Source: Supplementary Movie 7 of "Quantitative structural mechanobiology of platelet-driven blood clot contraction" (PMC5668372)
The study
The authors clot human platelet-rich plasma from healthy volunteers with calcium chloride and thrombin, then use time-lapse confocal microscopy and rheometry to study how platelets and the fibrin network behave during clot contraction, with and without inhibitors of myosin II or of platelet integrin αIIbβ3.

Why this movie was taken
It is one of several 3D reconstructions made from confocal z-stacks, showing different clot regions and viewing angles. This one is near the clot edge, seen from the top. Platelets are labelled with calcein (green) and fibrin with Alexa Fluor 594 fibrinogen (red); overlap looks yellow. No inhibitor is mentioned for this movie. The glass was probably pre-coated with Triton X-100 to prevent fibrin attachment, as in the related figure. Single panel; the white frame and grid mark the imaged volume. Scale bar 10 µm. The printed clock runs from 0 to about 22 min 47 s over 23 frames, so about 1 min per frame.

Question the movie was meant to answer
How do the platelets and fibrin network near the clot edge change in position and arrangement over time?

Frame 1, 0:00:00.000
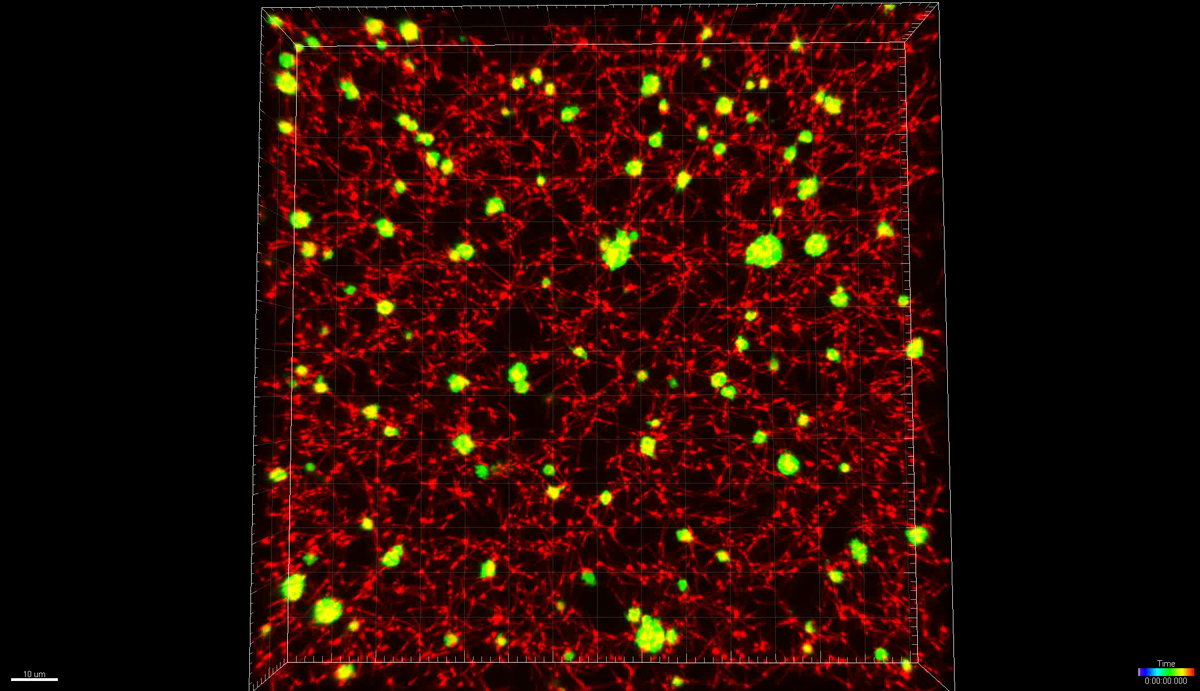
This is a young clot made from platelet-rich plasma, with few red cells to obstruct it: platelets embedded in a fibrin scaffold. Thrombin cleaves fibrinogen into fibrin, which polymerizes into branching fibers, and also activates the platelets. From other work, activated platelets extend filopodia and grip fibrin through integrin αIIbβ3. Myosin II pulling on actin then transmits force through that integrin, so the cells haul in fibers and the clot shrinks and stiffens. The movie asks how this plays out near the clot edge, where one side has little network to pull back and contraction could in principle become directional.

At time zero the fibrin has already gelled, forming a fine mesh that fills the roughly 130 µm wide volume fairly evenly, with open pores a few micrometres across. Calcein-loaded platelets have retained the dye, so their membranes are intact. Most are scattered as singles or pairs about 2–4 µm across, while a few clusters near 8 µm show that some aggregation has already occurred. Many platelets overlap with fibrin signal, consistent with fibrin on their surfaces, although looking down through the stack can also superimpose the two. Fibrin is not yet broadly gathered around the cells, so the network looks assembled but largely uncontracted.

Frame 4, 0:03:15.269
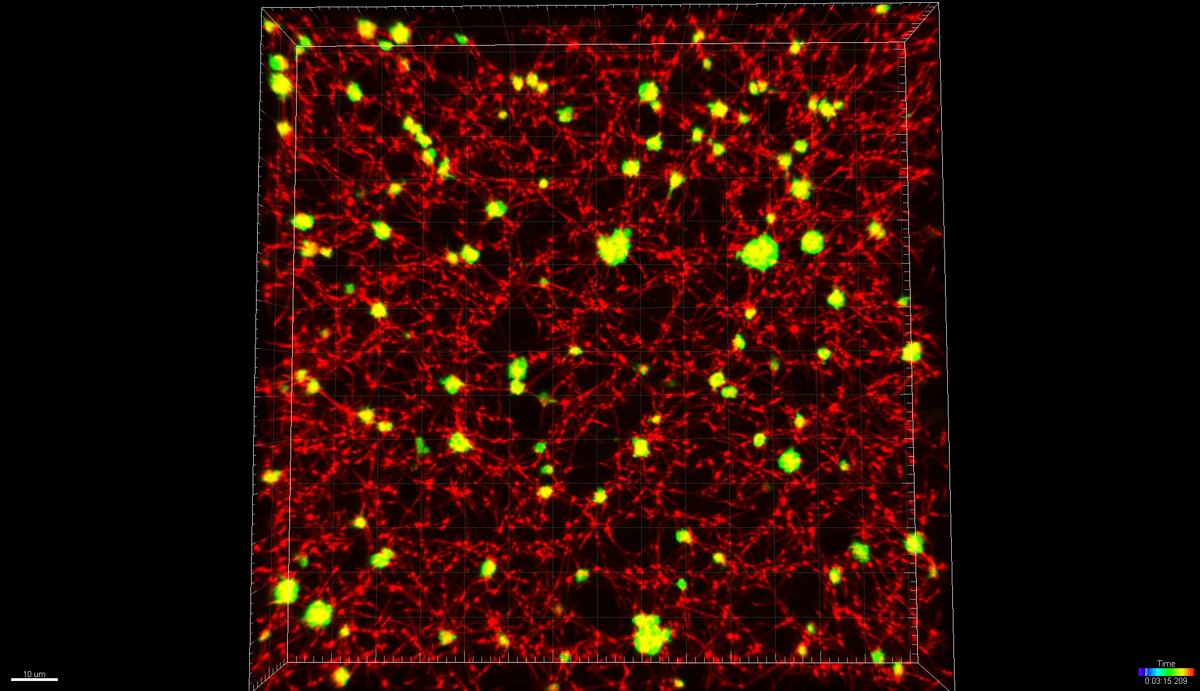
Contraction has begun locally, and the network already shears slightly with depth. Platelets carry more fibrin signal on their bodies than at the start, and fibrin beside a small platelet group at one lateral margin has brightened by about a third, while the centre and the opposite side barely change. This fits platelets reeling fibrin in through αIIbβ3, although continued fibrin assembly would also brighten the mesh. The aggregates are tightening: the one at the near margin has drawn its flanking platelets into one compact mass, and the lobed central one has rounded up, probably through myosin II tension across platelet-platelet and platelet-fibrin contacts.

Most embedded platelets moved about 1–2 µm or less, largely toward the brightening margin and keeping their neighbours. The matching side view (Supplementary Movie 8) shows the upper layers moving about 1 µm while the lowest layer hardly moves, so stage drift cannot explain it; the gel is probably held from below. By contrast, one platelet with little fibrin overlap appears to have travelled about 24 µm the opposite way in steady steps. It is probably unanchored and carried by fluid in the pores, which would suggest that fibrin attachment holds the others.

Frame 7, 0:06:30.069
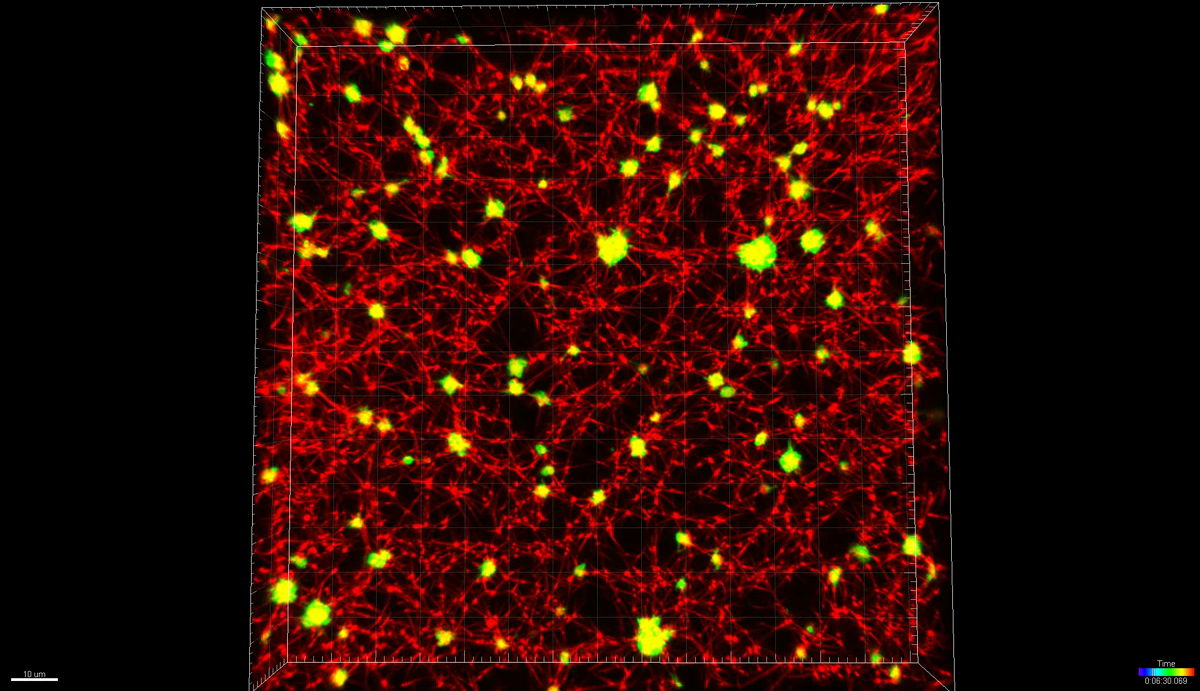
The platelets are now loading the scaffold more than moving through it: fibrin is gathering around them, but the clot has not visibly shrunk. The clearest change is still at the one lateral margin, where the mesh beside a small platelet group gains about another third in brightness, most of it in the first two minutes, and then levels off. Bright fibers converge on these cells, as expected if they are pulling in slack fibrin through αIIbβ3. Fibrin entering the imaged volume from outside it, or still polymerizing, could also contribute; the mesh elsewhere brightens too, but much less.

The central and near-margin aggregates gain more fibrin overlap, probably as strands are drawn onto their surfaces. Most platelets shift less than about 1 µm and keep their neighbours, so the anchored network is probably taking up tension before it deforms as a whole. The platelet that had been travelling through the pores hops about 4 µm early and then stops, perhaps snagged on a fiber. Inward contraction from the edge is still not evident.

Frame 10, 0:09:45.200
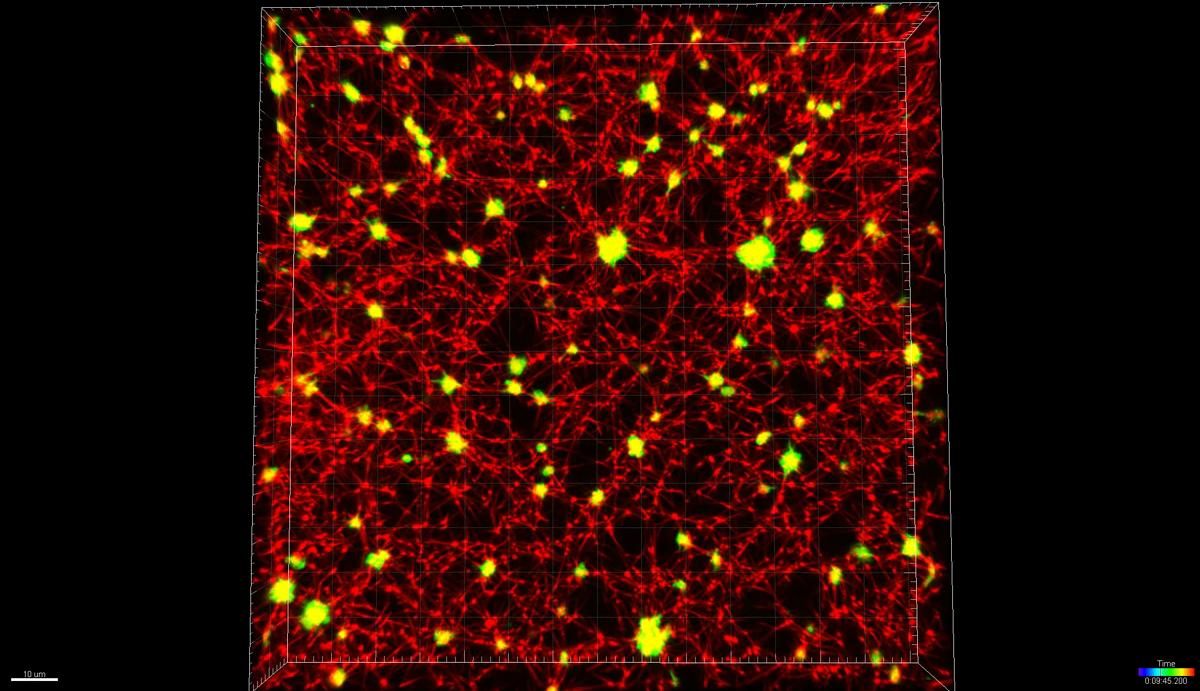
The clot is in a quasi-static phase: the platelets are active, but the scaffold as a whole barely yields. Most platelets keep their neighbours and move less than about 0.5 µm. Cells on the fibrin-dense side and in the centre shift slightly toward that margin, while those on the opposite side stay almost fixed. This could be a slight regional strain, but it is too small to establish directional contraction.

The clearer change is in single platelets. Several near the centre and the dense margin become more angular, with short calcein-filled projections pointing along neighbouring fibers, mostly in the later part of the interval. These are probably filopodia, which in other work pull fibrin in hand over hand through αIIbβ3 and actomyosin. The dense fibrin patch persists without obvious further growth and the large pores stay open, so tension, if it is building, is probably balanced by a connected network. A few dim platelets fade or brighten, perhaps through small movements in depth.

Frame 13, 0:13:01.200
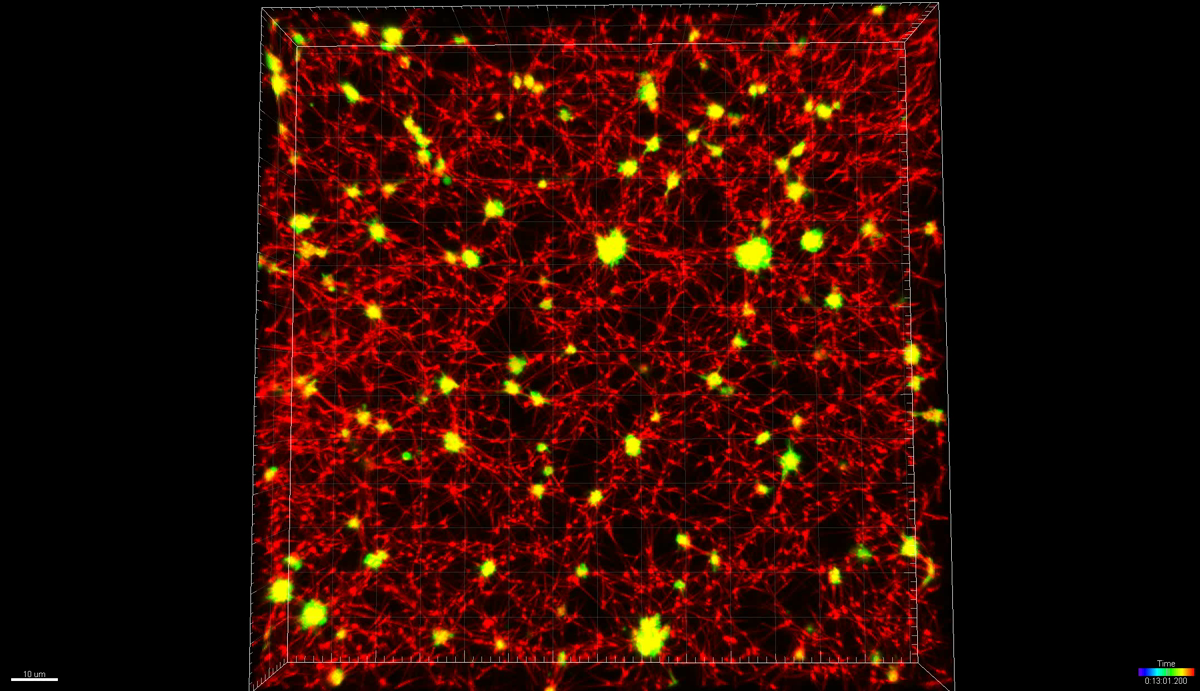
The network is still holding nearly static in plan under platelet load, and its most telling movement is now in depth. Several previously dim or undetected platelets become distinct, mostly in the later part of the interval: a few beside the dense fibrin patch, one near the large central pore, and others at the opposite margin. Their appearance at widely separated sites, without sideways travel, suggests that cells from just outside the sampled depth are being carried into it. The matching side view (Supplementary Movie 8) supports this: the upper layers sink by up to about 1 µm, middle layers by less, and the lowest layer stays put, so the clot is thinning rather than the focus drifting. New activation is unlikely, since calcein reports dye retention.

Within the plane, many platelets creep 0.2–0.7 µm toward the dense margin while others barely move. This split goes with depth more than with distance from the margin, upper cells moving and lower ones staying, so slow shear above a held lower layer is more plausible than drift, though still not proof of inward contraction. Aggregates stay compact, fibers still converge on them, and large pores remain open, so platelet pulling is probably still largely balanced by the network's elastic resistance and its attachments below and beyond the field.

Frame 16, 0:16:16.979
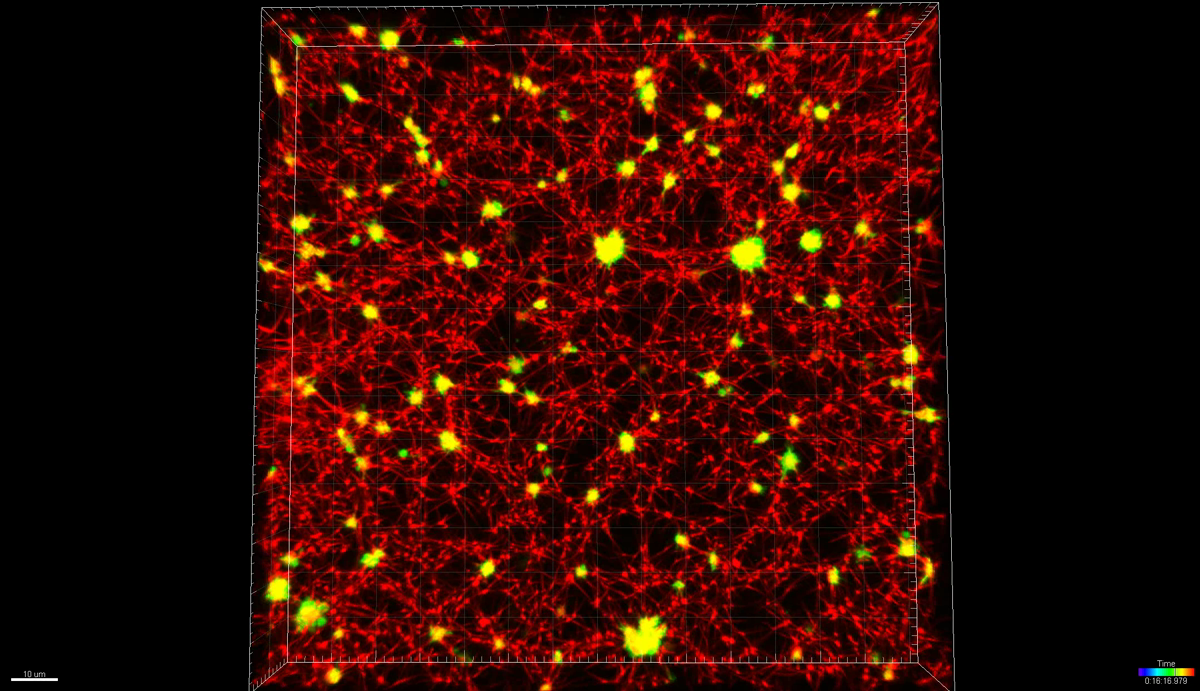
The network is yielding slightly but unevenly, as expected if platelet tension is overcoming local resistance. Several cells in the centre and on the side away from the dense fibrin patch move about 1–1.5 µm toward it, including the large central aggregate farther from the patch, while many cells nearer the patch move about 0.5 µm or less. A uniform stage shift cannot explain this. That aggregate moves while the platelet beside it stays nearly fixed because they lie at different depths: in the matching side view (Supplementary Movie 8) the upper layers slide and sink by roughly 1–2 µm while the lowest layer, which holds the fixed platelet, does not move. The clot is therefore both shearing and thinning above a held base.

More platelets emerge in the same step, including an elongated one beside the dense patch, seemingly linked to its neighbours. The near-margin aggregate only appears to broaden: a second mass enters at the top of the imaged volume, well above it, and overlaps it when seen from above. One large aggregate in the near corner becomes mottled and starts to lose calcein while its fibrin signal holds. It lies well inside the sampled depth, so it is probably loosening or leaking dye rather than moving out of the scan. Large pores persist, so bulk collapse is not evident.

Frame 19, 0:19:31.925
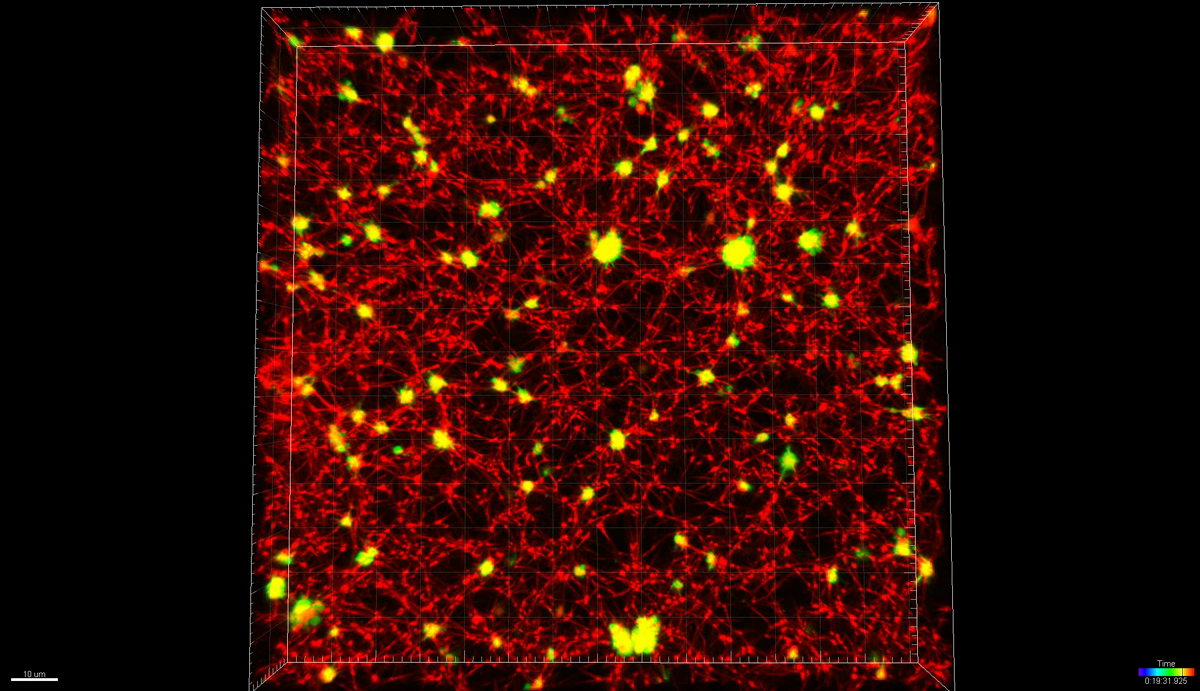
The network's slow yielding is now clearer and somewhat faster. Many platelets in the centre and on the side opposite the dense fibrin patch move about 1.5–2.5 µm toward that patch, accelerating after the first minute; the large central aggregate farther from the patch moves about 2 µm. Others scattered among them stay within about 0.5 µm. This mix of movers and non-movers rules out simple stage drift. The matching side view (Supplementary Movie 8) sorts them by depth: movement is greatest at the top, falls steadily downward and is almost nil in the lowest layer, while the upper layers also sink up to another 1 µm. The lowest cells are probably held by the glass or by fibrin attached to it.

The near-margin pair of masses shows the same shear: the upper one slides toward the patch over the lagging lower one, opening a cleft between them as seen from above. At the far end of the field, two overlapping platelet groups also slide apart.

The shared direction supports regional contraction, with tension probably transmitted through αIIbβ3-bound fibrin, although the pull could originate beyond the field. Large pores persist, so bulk compaction remains modest.

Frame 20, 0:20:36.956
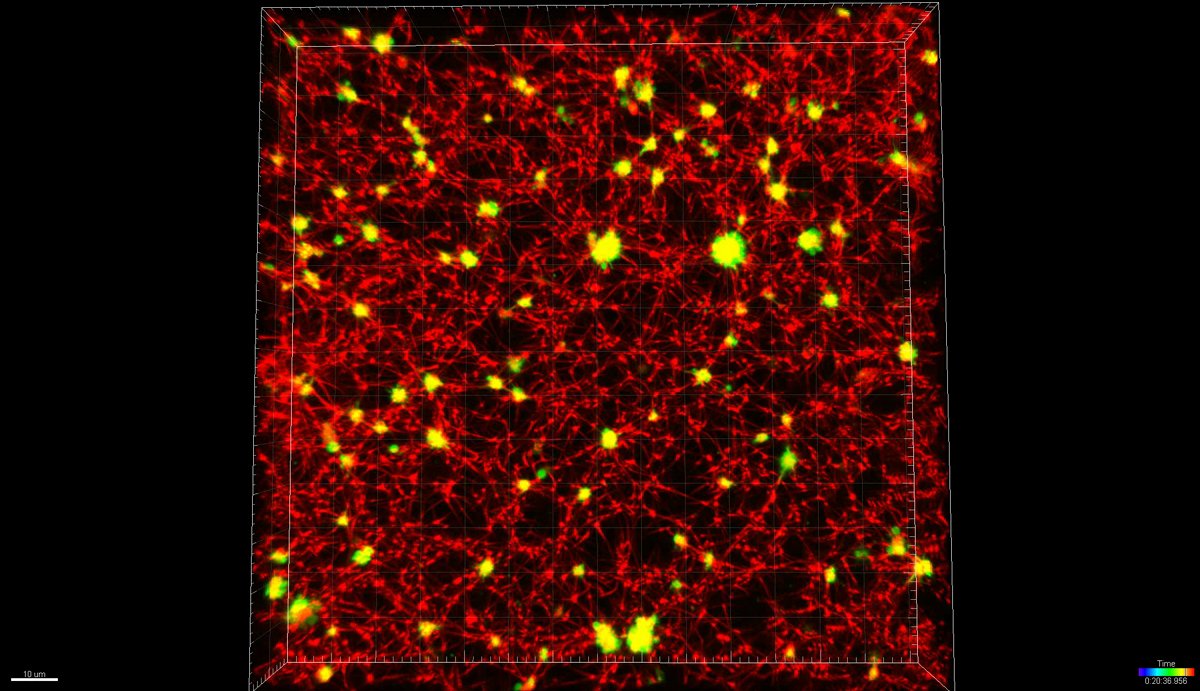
The network is now contracting much faster: in about one minute, cells move as far as they did over the previous three. The large central aggregate farther from the patch advances roughly 2.3 µm toward it, and a few smaller platelets on the far side move 3–4 µm. Many cells nearer the patch move about 1 µm or less. In the matching side view (Supplementary Movie 8) the uppermost layer moves more on the far side than on the patch side, so that layer is shortening as well as sliding, perhaps because resisting fibers or attachments beyond the field have given way. Sinking has stopped, with a slight lift.

Shear persists. The platelet beside the large aggregate, low in the stack, stays almost fixed, and the upper near-margin mass moves about 3 µm while the lower one moves about 1 µm.

At the margin opposite the patch, fibrin near the top breaks into repeated bead rows, showing that it moved during the z-scan, so fast retraction is starting there. A platelet pair and an elongated neighbour disappear from this fast layer while other cells are drawn in from outside the field. The missing cells were probably swept or smeared away rather than emptied of dye. The contraction is increasingly directional, but whether it runs inward from the clot edge remains unproven, since the edge is still outside the field.

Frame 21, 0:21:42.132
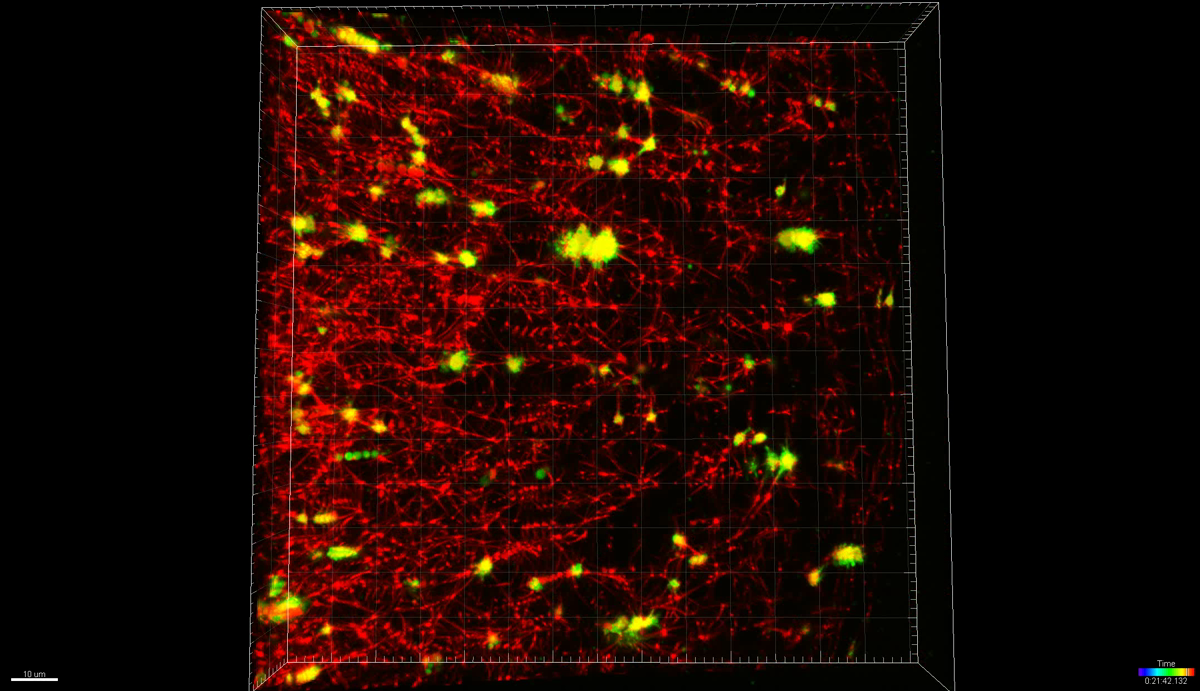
The clot has now given way: its upper layers retract abruptly toward the dense fibrin patch, much faster than the earlier creep. From above, fibrin thins to sparse strands across the opposite side and stays dense on the patch side, where many fibers now run along the direction of pull. The matching side view (Supplementary Movie 8) shows what remains as a wedge: full depth at the patch side, tapering to a thin lowest layer on the far side, with empty space above. The platelets that kept their places within about 0.5–1 µm belong mainly to the lower layers.

The wedge may be a truly sloping free edge, or an edge that swept more than 100 µm across the field while slices were recorded from the bottom upward. Platelets drawn out into streaks and bead rows along the pull, with their bases still in place, show that fast motion occurred during the scan, so the lower cells may simply have been imaged before they moved.

Of the two large central aggregates, the lower one persists near its former place, smeared toward the patch into an apparent double mass. The other, higher up, is gone with its layer. Stored actomyosin tension probably recoiled as adhesions or fibers failed. The receding boundary now looks like a retreating clot edge, strengthening the case for inward contraction.

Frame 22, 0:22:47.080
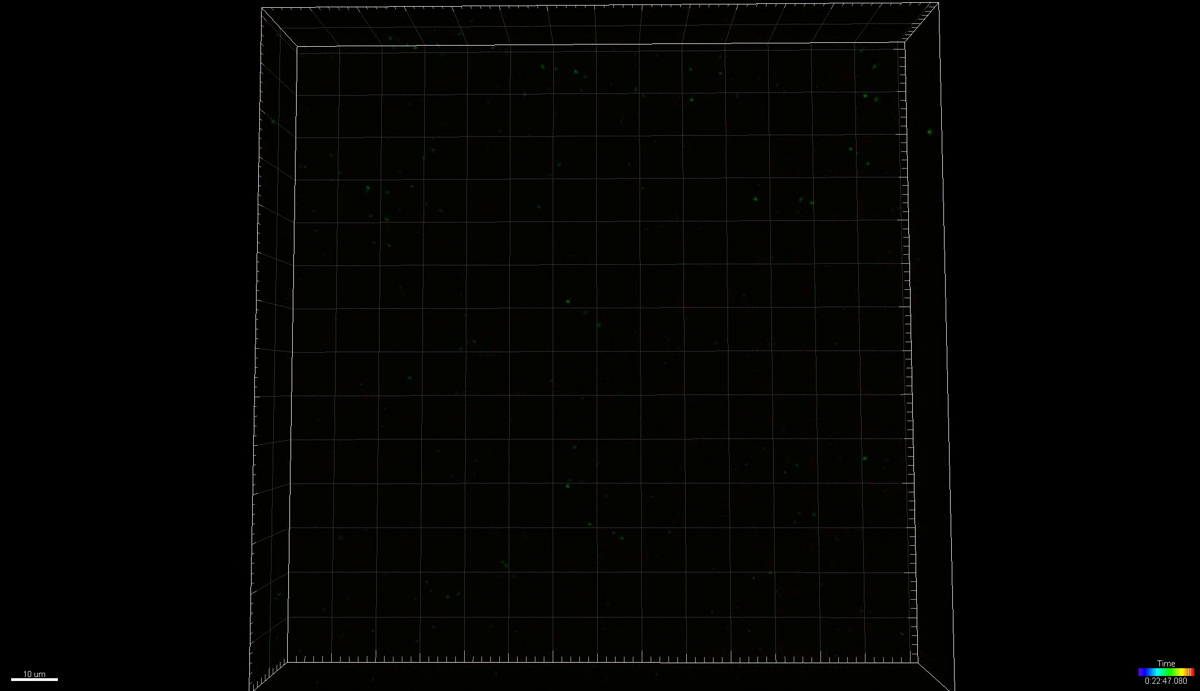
The clot has very probably pulled completely out of the imaged volume, finishing the abrupt retraction of the previous minute. The fibrin mesh, the aggregates and even the low-lying platelets that had held their places are all gone, leaving only faint specks about 1 µm or smaller. These are too small and dim to be the calcein-loaded platelets seen earlier. Similar specks already filled the emptied upper part of the volume a minute ago (Supplementary Movie 8), so they are the background of cleared fluid, perhaps debris or detector noise.

If the clot did leave, its last attachments failed within about a minute, and the integrin-coupled network retracted or lifted away as a unit, helped by the probably non-adhesive glass. Dye leakage could empty platelets but would not erase fibrin, and fibrinolysis would hardly clear both this quickly.

The half-emptied wedge of the previous frame is the intermediate stage, which makes a lost focus or failed scan less likely, though not impossible. The directional retraction rests on that frame; this one cannot show where the clot went.

